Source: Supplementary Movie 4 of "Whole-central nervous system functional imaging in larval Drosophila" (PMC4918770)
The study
The authors built a fast multi-view light-sheet microscope and analysis software to record calcium signals across the entire central nervous system (brain and ventral nerve cord) of third-instar Drosophila larvae, dissected out and embedded in agarose in saline.

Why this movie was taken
It shows the two-photon mode (940 nm excitation, 2 volumes per second). Neurons throughout the CNS express the calcium sensor GCaMP6s (57C10-GAL4, UAS-GCaMP6s; brighter when calcium rises). No stimulus or drug is described. Both panels are maximum-intensity projections of the same specimen: left, background-corrected raw fluorescence; right, ΔF/F, the change relative to a sliding baseline, on a grey scale from 0.5 to 4.0. Anatomical regions and the anterior end are not labelled. The clock gives seconds from the onset of imaging; the movie consists of excerpts from a one-hour recording, so the clock may jump. Scale bar 50 µm.

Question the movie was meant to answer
Where and when does calcium activity change across the isolated CNS, and is there any spatial or temporal pattern to it?

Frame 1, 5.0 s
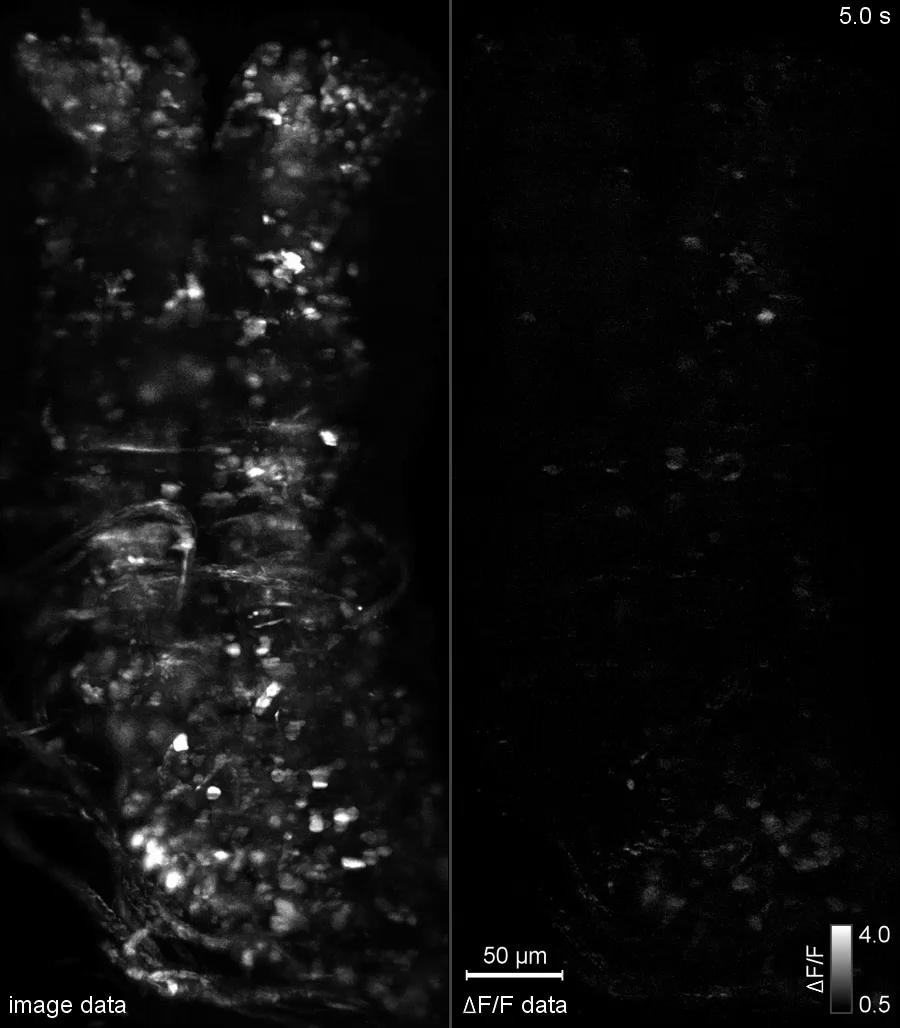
The isolated larval CNS generates its own activity here, because dissection has removed sensory input from the body and muscle feedback. Two brain lobes join a ventral nerve cord, where cell bodies form an outer cortex around a neuropil of axons, dendrites and synapses, and nerves carry axons in and out. The paired lobes beside the midline cleft are probably the brain, which would put the posterior cord at the opposite, nerve-rich end. In other larval preparations, isolated cords still produce motor-like waves passing from segment to segment. This recording asks whether such order appears here. GCaMP6s reports calcium entering active neurons, but it rises and decays too slowly, and is sampled too coarsely at 2 volumes per second, to resolve single spikes.

At 5 s the system is mostly quiet. A few scattered cell bodies, and a loose group near the nerve-rich end, show modest calcium rises, while most of the cord and both lobes stay near or below the display threshold. Many of the brightest raw cells barely register in ΔF/F, so their brightness probably reflects sensor expression or steady calcium rather than a current change. One frame cannot show whether the active cells belong to a wave.

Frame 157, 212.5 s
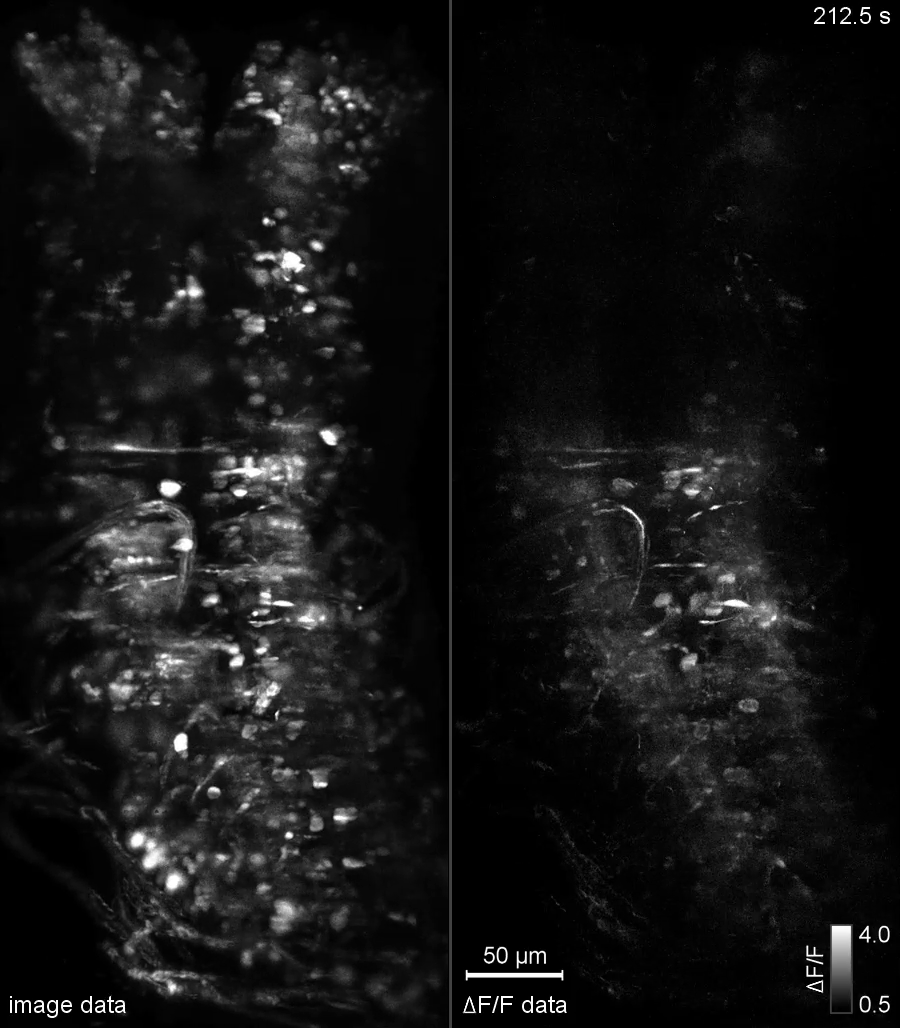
The cord produces repeated waves of activity that sweep away from the presumed brain. From about 11 s calcium rises in neuropil of the brain-side and middle cord, and by 21.5 s a front has run on through the distal levels to the far end and its nerves. Three more waves reach the far end at about 27.5, 35 and 42.5–44 s, each crossing the last 100 µm in roughly 2 s. Brain-side neuropil dims as each wave passes and then partly recovers, and one lobe, only weakly active, dips too. By 57.5 s the neuropil is silent, but a file of cell bodies beside the midline still glows, probably serially repeated neurons whose somata clear calcium more slowly than their processes.

After a clock jump, a second bout begins at the same levels by 197.5 s, initially extending farther on the side that was weaker before and lighting commissural fibres that cross the midline. A wave reaches the far end at 208 s. By 212.5 s it has faded there while brain-side neuropil has recovered.

If the orientation is right, this anterior-to-posterior direction matches fictive backward crawling; in isolated larval cords such waves last about 5 s (PMC4637366). The ordered spread suggests relayed central pattern-generating circuits, since sensory feedback is absent.

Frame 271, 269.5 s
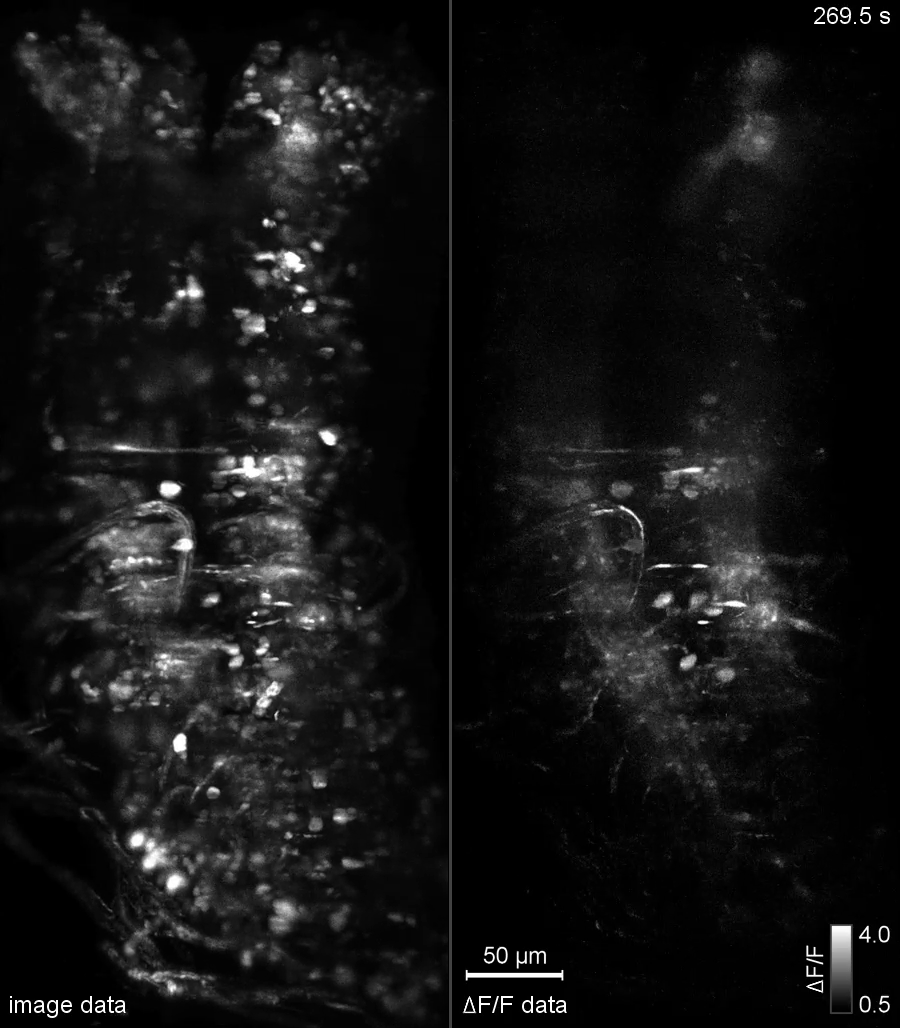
The cord sends one more wave to its far end, falls silent, then opens a third bout, so this pattern recurs without sensory feedback. At 214 s middle neuropil on the stronger side flares with its nerve roots, and by 217 s the front has passed to the far end and its nerves. By 221.5 s paired cell bodies at successively more distant levels are lit, and at 232 s they still glow although the neuropil has shut off, supporting slower somatic calcium clearance. Almost all activity has faded by 250 s, so these are discrete bouts separated by rest.

The third bout is under way by 260.5 s, mainly in neuropil on one side. By 269.5 s the other side has joined strongly, and many of the same commissural fibres, curved axon bundle and midline-adjacent somata are active again. Far neuropil and the more distant somata remain dark, so no wave has yet run down the cord.

The lobe that rose weakly in earlier bouts now activates more strongly, with a tract-like extension toward the cord. Because its rise begins slightly after the cord's, ascending feedback is a plausible guess, but shared or descending drive remains possible.

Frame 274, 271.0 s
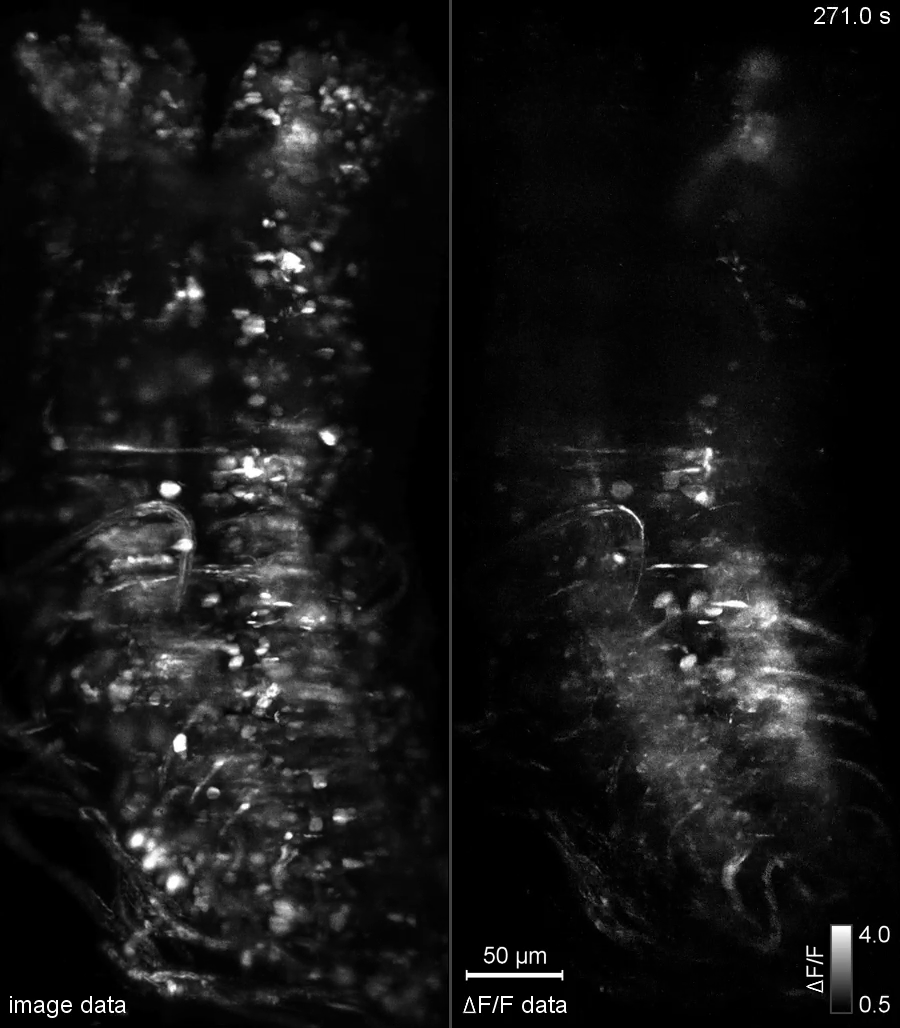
The cord launches another wave away from the brain, and these two moments catch its front part-way. In 1.5 s calcium rises through roughly 90 µm of neuropil on one side, about tenfold at the nearer levels, less at each more distant one, and hardly at all beside the tip. That graded profile is what a moving front would leave, and it matches the earlier waves, which crossed the last 100 µm in about 2 s. The opposite neuropil strengthens less but with the same order. Relay between segments therefore explains it well.

The activity also reaches the periphery: several nerve roots on the stronger side and nerves at the far end brighten. These are probably motor axons carrying output, since dissection has removed normal sensory input. Looping processes at the tip light before the neuropil around them, so some long axons may carry activity ahead of the front.

More distant midline somata stay mostly dark although neuropil beside them is active, so their calcium probably lags that of the neuropil. Neuropil near the curved bundle is already dimming, and the brain lobe weakens slightly as the cord surges, as brain-side regions did during earlier waves.

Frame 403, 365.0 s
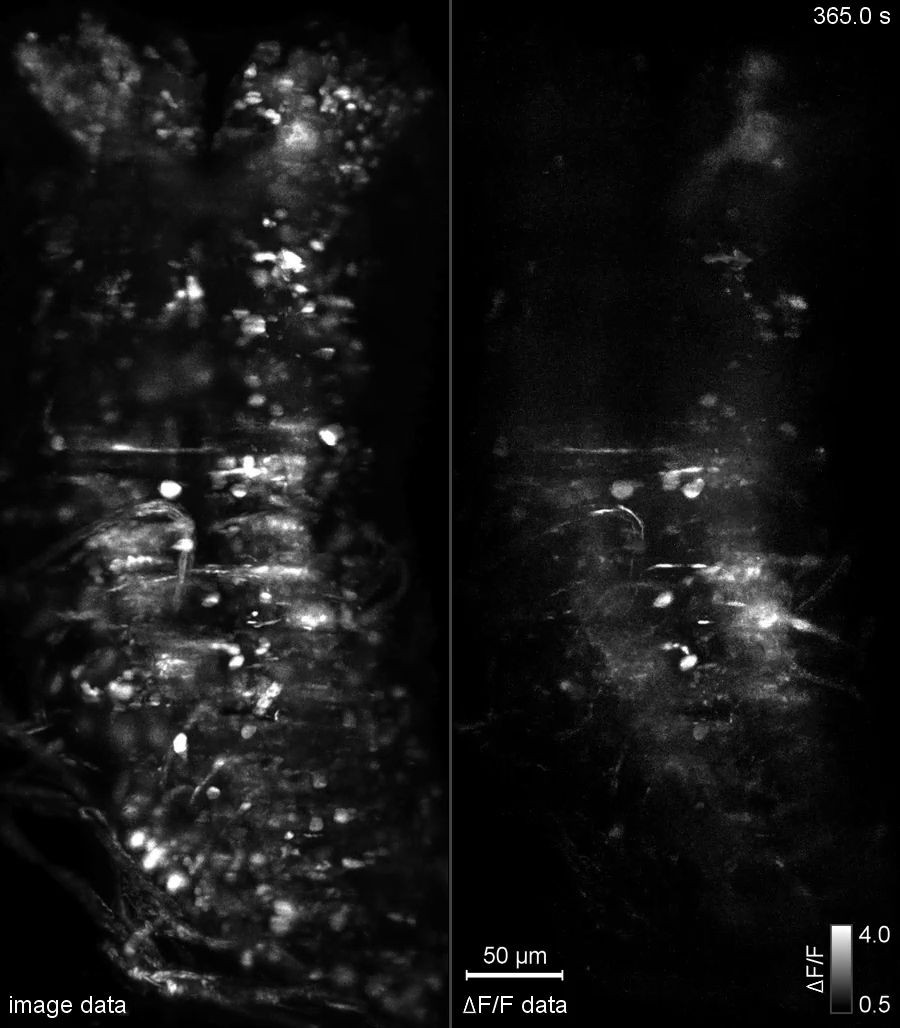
The cord completes its wave, sends a second one down its length, rests, and starts another bout, with somatic calcium again outlasting synaptic activity. The first front reaches the tip at 272.5 s and has faded there by 281.5 s, while middle neuropil on the stronger side stays active. At 284.5 s that region flares again, and by 286–287.5 s the second front reaches the far neuropil and its nerves. Brain-side neuropil and the active lobe dim as each wave passes and recover a few seconds later, so the two ends of the CNS alternate, perhaps through inhibition.

Distant midline somata, dark at 271 s, light up in pairs after the first wave and brighten with the second. By 304 s they glow without neuropil activity, and by 314.5 s they have nearly faded, so they follow the waves with a lag.

After a clock jump, weak calcium rises are present in the brain-side cord by 353 s. By 365 s the middle neuropil and a nerve root on the same favoured side are strongly active, while far levels remain weak. The same brain lobe fell silent with the cord and now rises with it again, suggesting shared or reciprocal drive.

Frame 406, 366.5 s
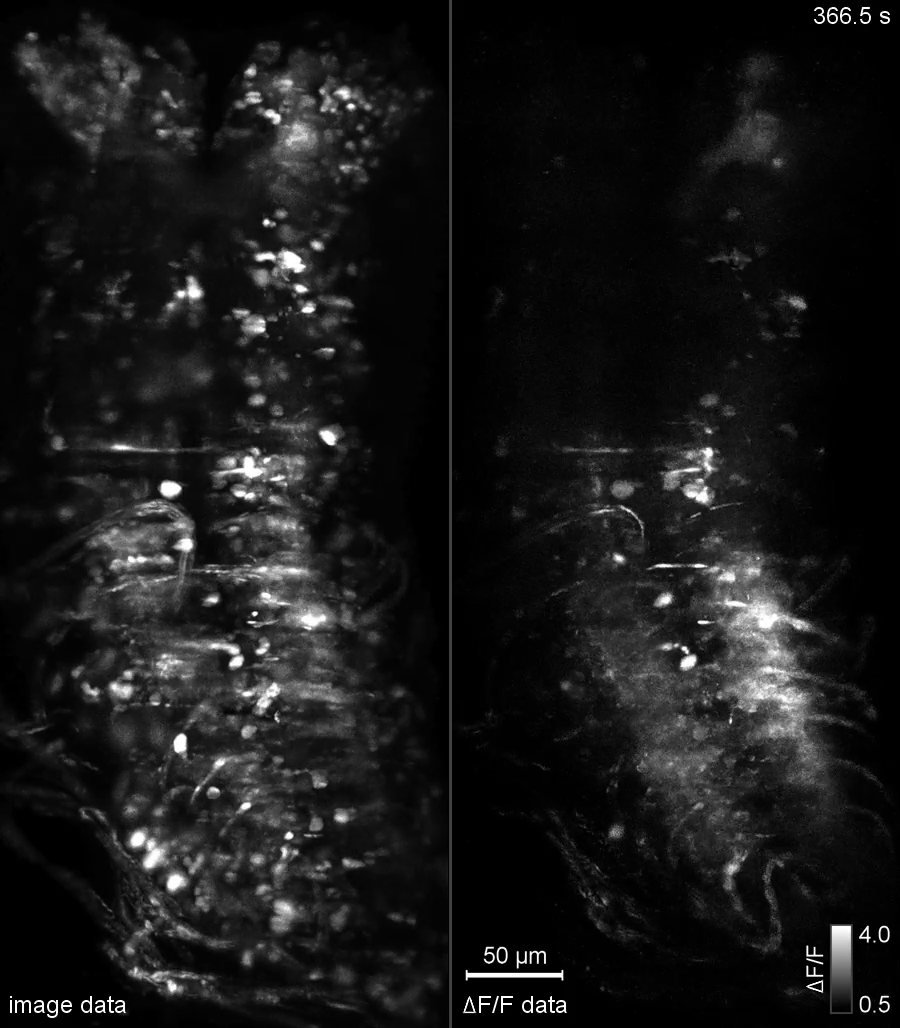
The cord launches a wave again, with much the same front as at 271 s, so this is a recurring motor mode rather than a one-off. Within 1.5 s strong calcium activity extends through roughly another 80 µm of neuropil on the favoured side, steeply weaker with distance and almost absent beside the tip, while the opposite neuropil rises less. The bout therefore has two stages: a graded build-up in brain-side and middle neuropil lasting many seconds, then a quick front running away from the brain, probably relayed between segments.

Nerve roots at successive levels on the favoured side light up, as do nerves at the far end, again suggesting that motor axons carry the burst outward. Brain-side neuropil dims meanwhile on both sides, so activity shifts away from the brain.

Most distant midline somata remain dark, as in the earlier wave, supporting their late recruitment. The active brain lobe weakens a little instead of strengthening, so any drive it shares with the cord sets the bout more than it times the wave.

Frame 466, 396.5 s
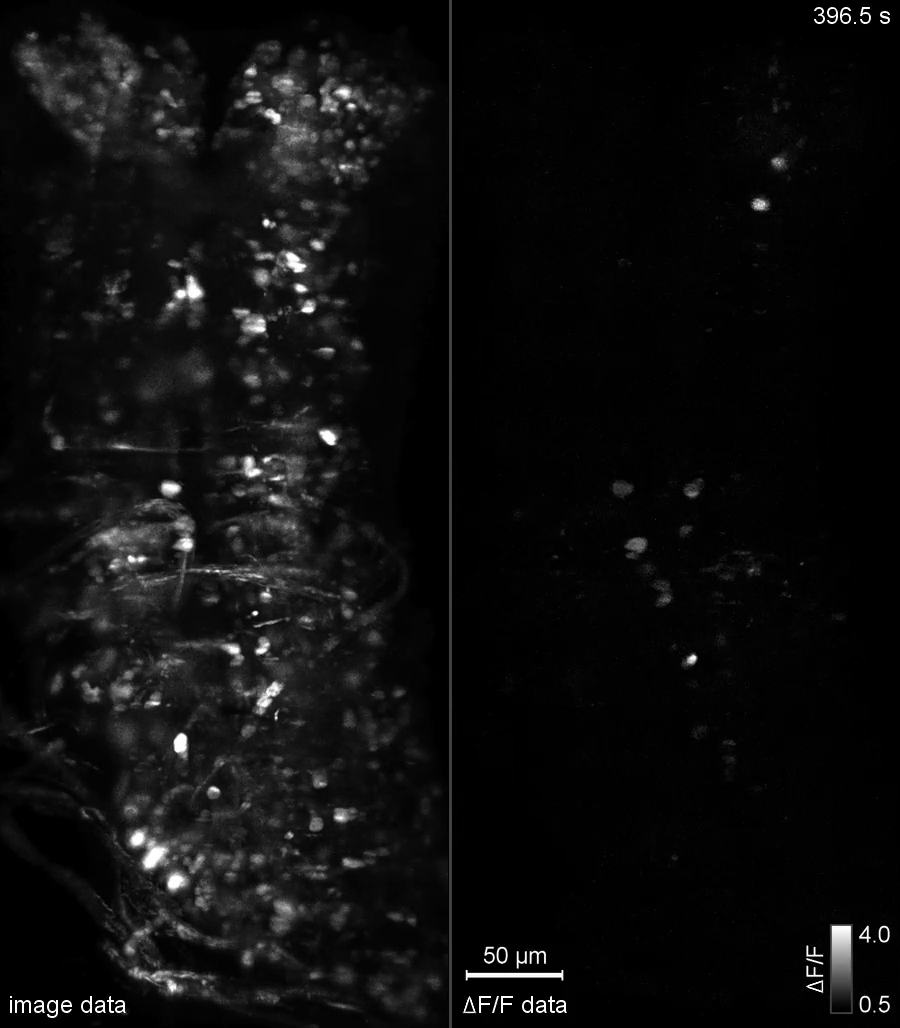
The cord completes its wave and returns to rest. The front reaches the far neuropil, tip and nerves at 368 s, 1.5 s after the middle levels peaked, so the burst does travel away from the brain. By 371 s the far end has dimmed sharply while neuropil nearer the brain has recovered modestly on both sides, again an alternation between the two ends. By 377 s most synaptic activity and nerve-root output have faded, probably through inhibition or synaptic fatigue.

The distant midline somata light up between 371 and 377 s as the neuropil around them dims. No second wave is visible, so this one probably loaded them, with somatic calcium rising late and clearing slowly. One midline soma brightens again at 396.5 s, perhaps from isolated firing.

The brain lobe weakens during the wave, recovers by 375 s, outlasts the cord's output and is nearly silent by 386 s. A soma at its base switches on by 381.5 s and stays lit, possibly marking the bout's end; one occurrence cannot show that.

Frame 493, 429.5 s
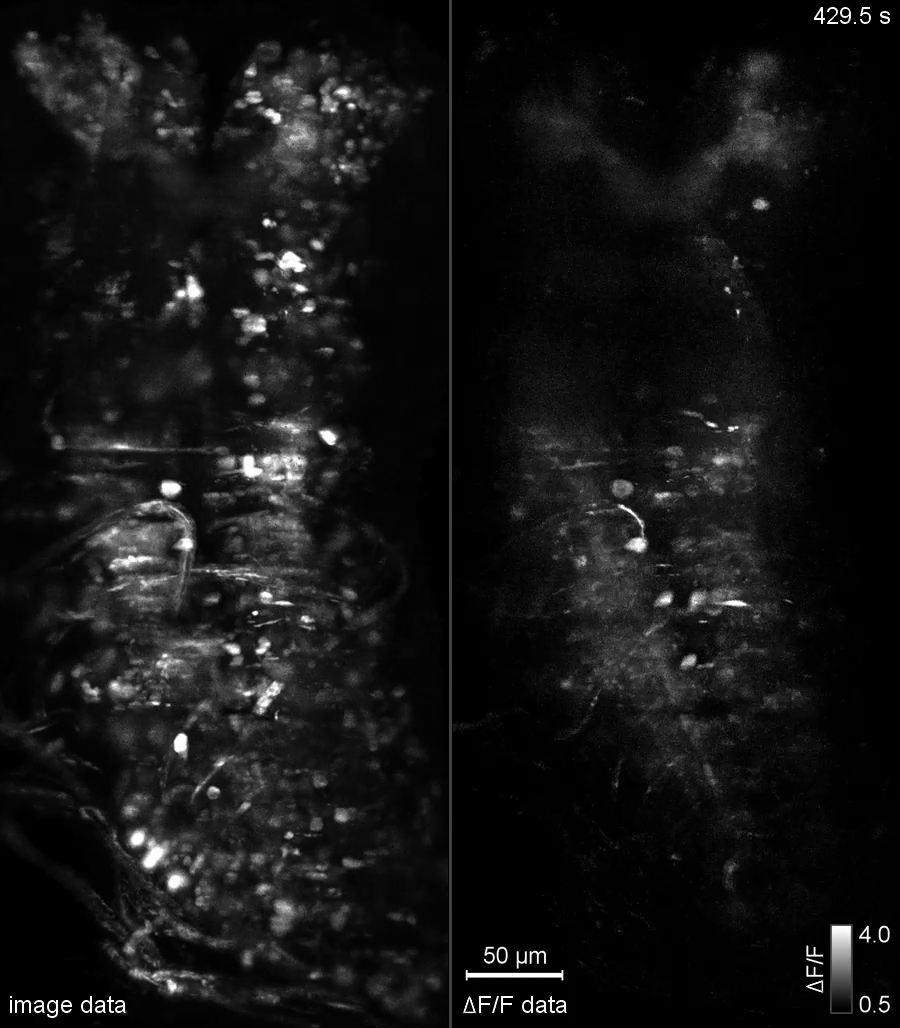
The CNS starts a different kind of bout, with both brain lobes and the cord joining in. After a clock jump, most midline somata have cleared their calcium by 420.5 s. A faint rise is already present in one lobe, and by 422 s it extends through a band of neuropil linking both lobes. The cord follows, weakly on both sides at 425 s, then broadly across its middle levels by 428 s. This order favours descending or shared drive over my guess of ascending feedback, though order alone does not prove it.

The cord's activity is more balanced between sides than in earlier surges, and far-end nerves barely brighten. It may be a distinct, bilateral motor mode. The distant midline somata now light up by 428 s alongside the neuropil, so their late recruitment is not a fixed rule. One midline soma brightens together with the curved process that reaches it, probably its own neurite. The soma at the lobe base stays lit on both sides of the jump and into this bout, so it does not simply mark a bout's end.

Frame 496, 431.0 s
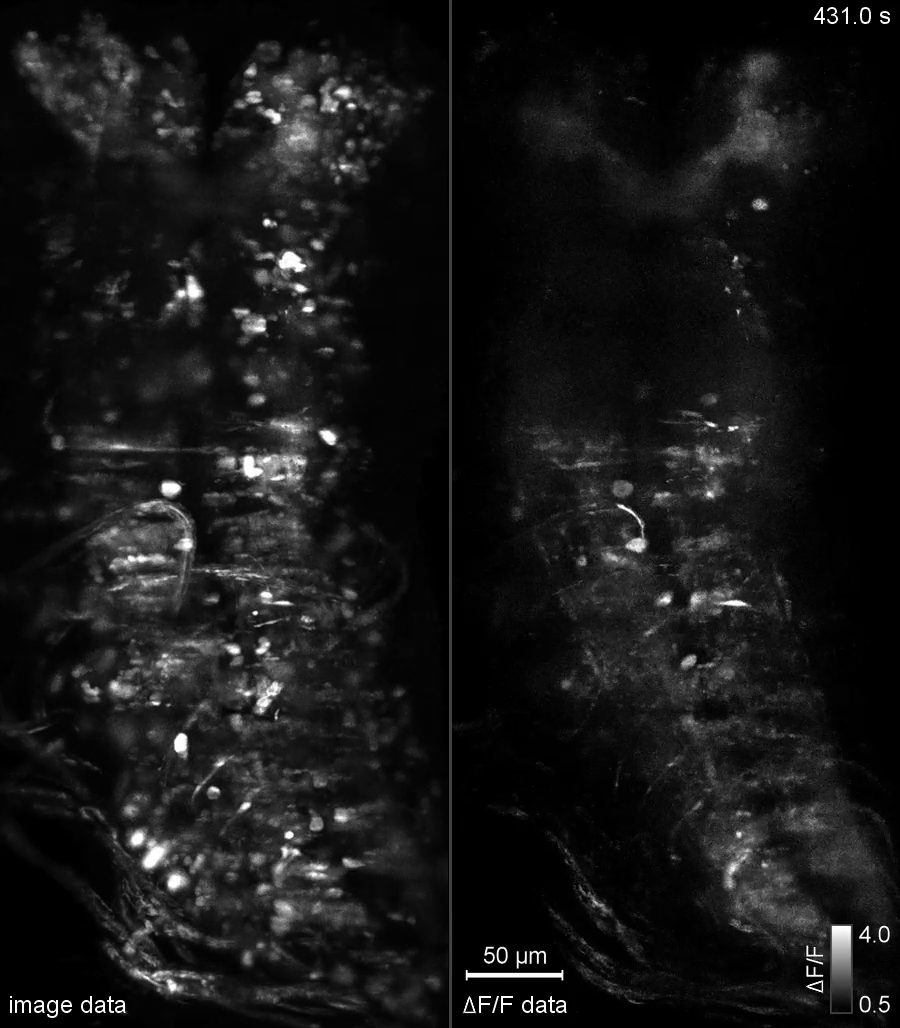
The cord now recruits its far end, so the bout that began with brain and middle-cord activity reaches the presumed posterior segments. Within 1.5 s calcium rises through roughly 80 µm of previously quiet neuropil. The rise is strongest toward the tip and weaker in the levels between, the reverse of the backward-type waves, whose front was brightest nearer the brain. Long-range descending input may excite the terminal segments directly, or these segments may fire on their own. In other isolated larval cords, posterior segments sometimes fire together, usually starting a forward-type wave but in about a quarter of cases starting none (PMC4637366). Spread toward the brain would tell these apart.

Far-end nerves brighten along their length, probably as motor axons carry the burst outward, and finer processes on the opposite flank rise too. My note that these nerves barely respond held only for the early phase. Diffuse middle neuropil weakens on one side, the lobes strengthen only slightly, and the midline somata stay loaded.

